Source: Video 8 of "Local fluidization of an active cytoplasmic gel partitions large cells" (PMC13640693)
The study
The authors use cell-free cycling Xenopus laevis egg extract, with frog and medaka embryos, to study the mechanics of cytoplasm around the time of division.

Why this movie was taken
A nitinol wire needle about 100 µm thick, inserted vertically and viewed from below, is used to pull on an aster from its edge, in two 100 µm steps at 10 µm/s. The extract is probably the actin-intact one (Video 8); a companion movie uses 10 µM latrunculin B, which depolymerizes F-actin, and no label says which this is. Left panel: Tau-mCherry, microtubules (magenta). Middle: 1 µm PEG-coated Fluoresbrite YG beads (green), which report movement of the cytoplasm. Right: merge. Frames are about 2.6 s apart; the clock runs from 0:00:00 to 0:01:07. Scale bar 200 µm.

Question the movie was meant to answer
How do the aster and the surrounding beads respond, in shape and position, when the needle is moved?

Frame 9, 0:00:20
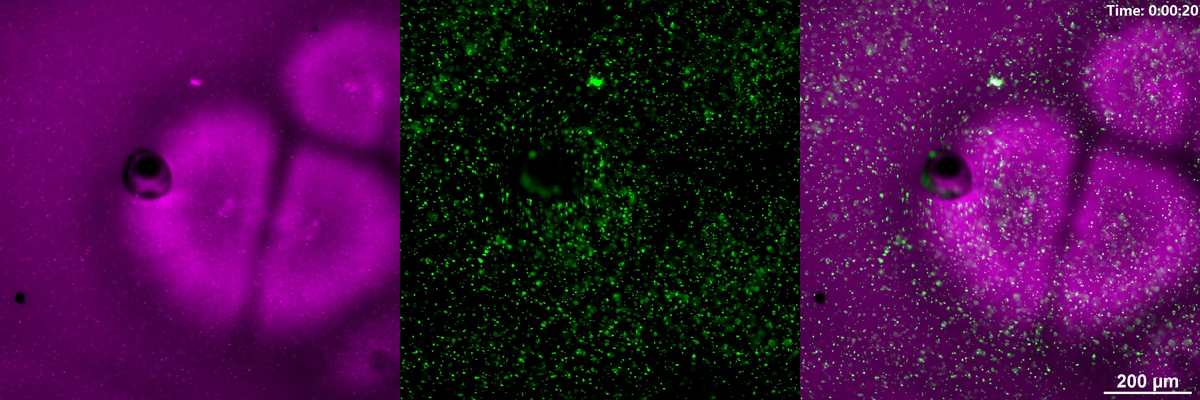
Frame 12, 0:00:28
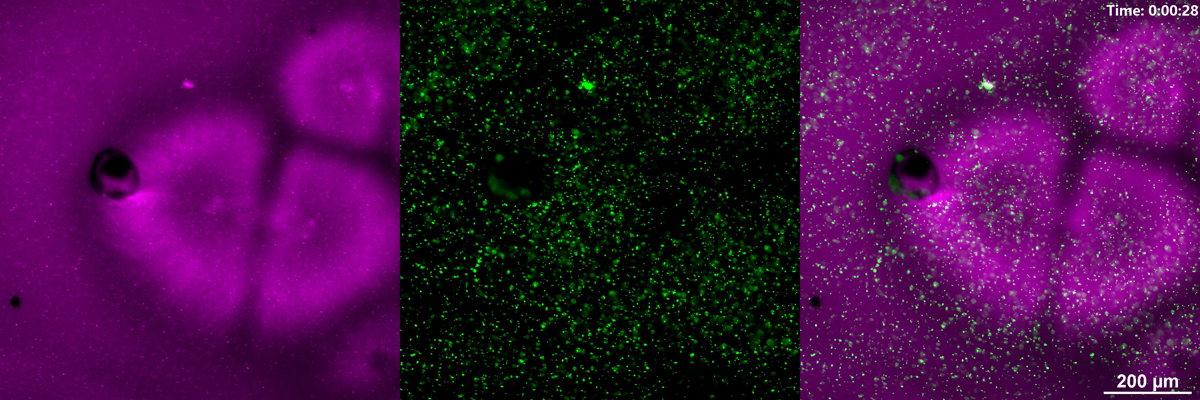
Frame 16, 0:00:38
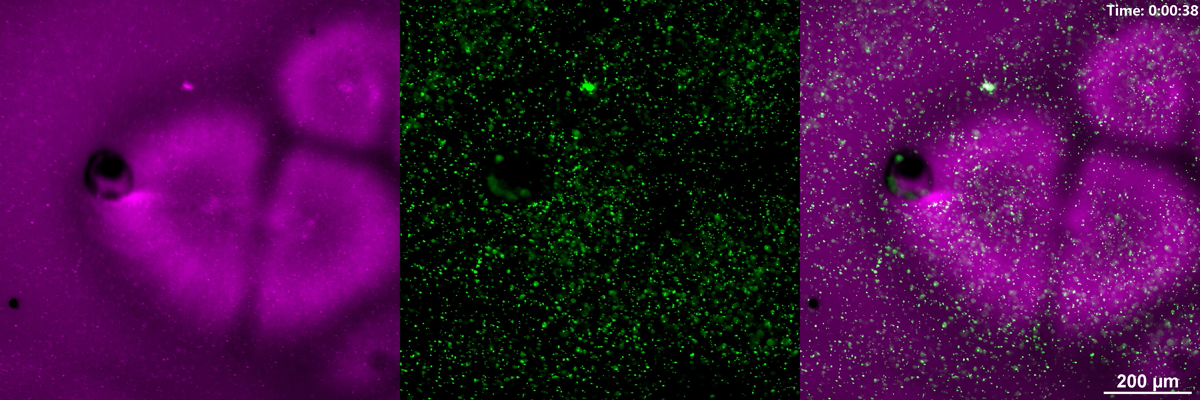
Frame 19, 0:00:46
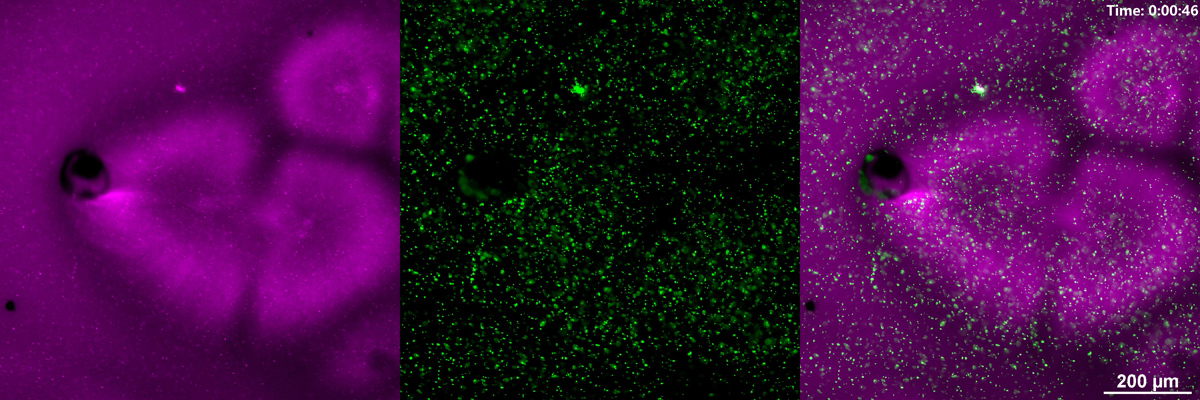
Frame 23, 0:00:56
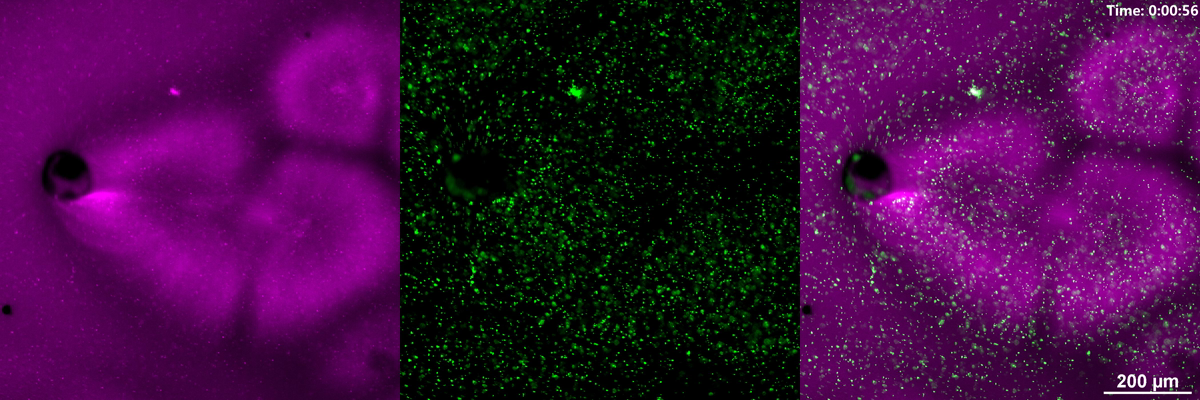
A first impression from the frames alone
The cleft opens at one end while its middle fills in, so the sister asters part unevenly. Frames: from rest to the last frame, the cleft end near the third aster widens to about twice its resting width. The middle loses contrast around a Tau-bright patch on the line joining the two aster centres, and the opposite end stays a narrow slit. Established: where asters meet, antiparallel microtubules recruit Aurora B and Kif20A, and the zone loses microtubules and F-actin and softens in related extracts. Inference: this soft boundary may part where it is free but be tethered in the middle, perhaps by a spindle-midzone remnant drawn into a microtubule bridge. Alternatively, the needle lies on the third-aster side of the centre line, so the pull may swing the aster about the closed end like a hinge, with no special tether. Uneven boundary strength would matter because such zones guide the cleavage furrow.

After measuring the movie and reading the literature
A little-stretched strip links two pulled asters
In one movie, when a needle drags one of two neighbouring microtubule asters in frog egg extract, the gap near the needle stretches with its surroundings, but a short strip near the line joining the aster centres hardly stretches and the near side of the sister aster is pulled along with it.

What is missing comes first. There is one actin-intact pull of one aster pair, in one focal plane. No z-stack, midzone cut, opposite-side pull or actin, CPC or PRC1 label exists here, and the paper's Fig. 5 could not be opened.

A needle drags the left of two sister asters in two steps of about 97 um. The first reader saw the cleft open near a third aster, fill in at the middle and stay shut at the far end. The open end is real: the Tau gap goes from 48 to 80-87 um. The far end stays a slit. The middle loses its contrast, but mainly because the pulled wall dims from 157 to about 105; the core rises only from 98 to 104-108. This happens only while the needle moves, so it is not microtubule growth, and tilt or defocus may explain it. The Tau image does not show a bridge.

Bead motion gives a different reason to look at the middle. Near the third aster the cleft stretches 0.29, no more than the pulled aster, so it does not part specially. At rows 203-233, near the centre line, cleft strain is 0.06 (0.00-0.14; 24 tracks), against 0.50 in the pulled aster and 0.54 in the sister. The cleft just above strains more by 0.22 [0.13, 0.30]. Just below, the difference is 0.11 [-0.02, 0.21], so the lower limit of the strip is not established. Both needle steps show the pattern, and beads alone show it. In a whole-field scan the mid-cleft ranks first of 930 boxes, though compressed boxes near the needle come close, 0.37 against 0.40.

Other results weaken it. PIV gives a smaller contrast. Sharp and blurred beads differ by 7 px in the left flank, so depth matters there. Splitting by sharpness leaves too few tracks at the cleft. The authors abandoned particle tracking for these movies.

A hinge explains the shut end but not the sister's localized strain. Soft aster centres could give a similar profile without a stiff strip, and that rival remains open. A tether is the best reading, about even odds; a midzone remnant is only a candidate.

The text and legends read do not describe the cleft during pulling. Needle pulls on mammalian midzones already show pole-to-pole force transmission (PMC13081819). What is left as new is one case of a low-strain strip between large extract asters. The other needle movie, which tears, shows none, but cannot test it.

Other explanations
1) Hinge from an off-axis pull. For: needle at row ~167, above the centre line; bottom strains little (0.08); the dip-and-recovery that would exclude a hinge is not significant (below minus middle [-0.02, 0.21]). Against: it does not predict the sister flank straining 0.54 at rows 203-233 but 0.09 above and 0.15 below (differences exclude zero). Good for the shut far end; as sole account 0.15.
2) Decay with distance in a uniform medium. For: explains the open end, where cleft strain (0.29) is not above the pulled aster's (0.38, wide interval). Against: no plateau expected between two steep drops; a rough screened-flow fit leaves structured residuals, but over the whole aster pair, so it is only a weak null. 0.1 for the middle.
3) Soft aster centres rather than a stiff strip. For: the excess strain sits next to the two centres, which are Tau-poor; a soft centre either side of an ordinary cleft gives the same profile. Against: cleft strain at the middle is also below that just above it (0.22 [0.13, 0.30]). Not separable without force measurement; 0.25.
4) Tilt, depth or defocus. For: Tau fading is step-locked, edges near the needle blur (13.5->18-20 px), row 300 does not; sharp and blurred beads differ by 7 px in the left flank. Bead advection fails to predict the lost mid-cleft. Likely main cause of Tau contrast loss (0.65); for the bead plateau 0.15.
5) Microtubule regrowth: contrast flat in holds; 0.05.
6) Tracking error: two channels roughly agree, but tracks are few; 0.1.
(Probabilities overlap.)

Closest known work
PMC13081819 (opened at passages), nearest: microneedles pull mammalian anaphase midzone bundles; they do not slide apart or detach, and force passes between poles, PRC1-dependent. Same: the region between poles transmits pull. Left as new: a low-strain strip across the cleft between large sister asters in egg extract, in one movie, material unknown.
PMC7759381 (opened at passages): extract asters move as an integrated gel; CPC-positive zones lose microtubules and F-actin and soften (citing Field 2019, not reachable). Same system; no needle, no stiff centre reported in passages read.
PMC13640693 (source, opened): actin-dependent coupling, fluidized midplane.
PMC6200392, PMC6616649 (not opened, abstracts): PRC1/KIF4A overlaps in vitro; possible mechanism only.
PMC7117910 (not opened): needle on metaphase spindles; local reinforcement near chromosomes.

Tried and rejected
Tau refill as evidence of a bridge: rejected; the wall fades more than the core brightens.
Regrowth: rejected; no change in holds.
Special parting at the open end: not supported; strain there is not above the pulled aster's. Tau width grows more (21->35-38 px) than beads predict (27.5 px), partly edge blur and PIV smoothing.
'Dip with full recovery below': withdrawn; interval includes zero.
Tau specks as a full independent replicate: not enough tracks. Sharp/blurred split: too few at the cleft to settle depth.
First strict tracking too sparse, redone with looser threshold: an analysis choice made after looking.
LatB as control: same scan gives at most 0.09 for uncompressed cores (p95 0.03), but displacements are smaller, its needle tears free and the pull geometry differs, so absence there says nothing about F-actin.
Identity: coherent stretch fits the actin-intact description; the torn slot in media-1 fits LatB. File labels do not match contents.

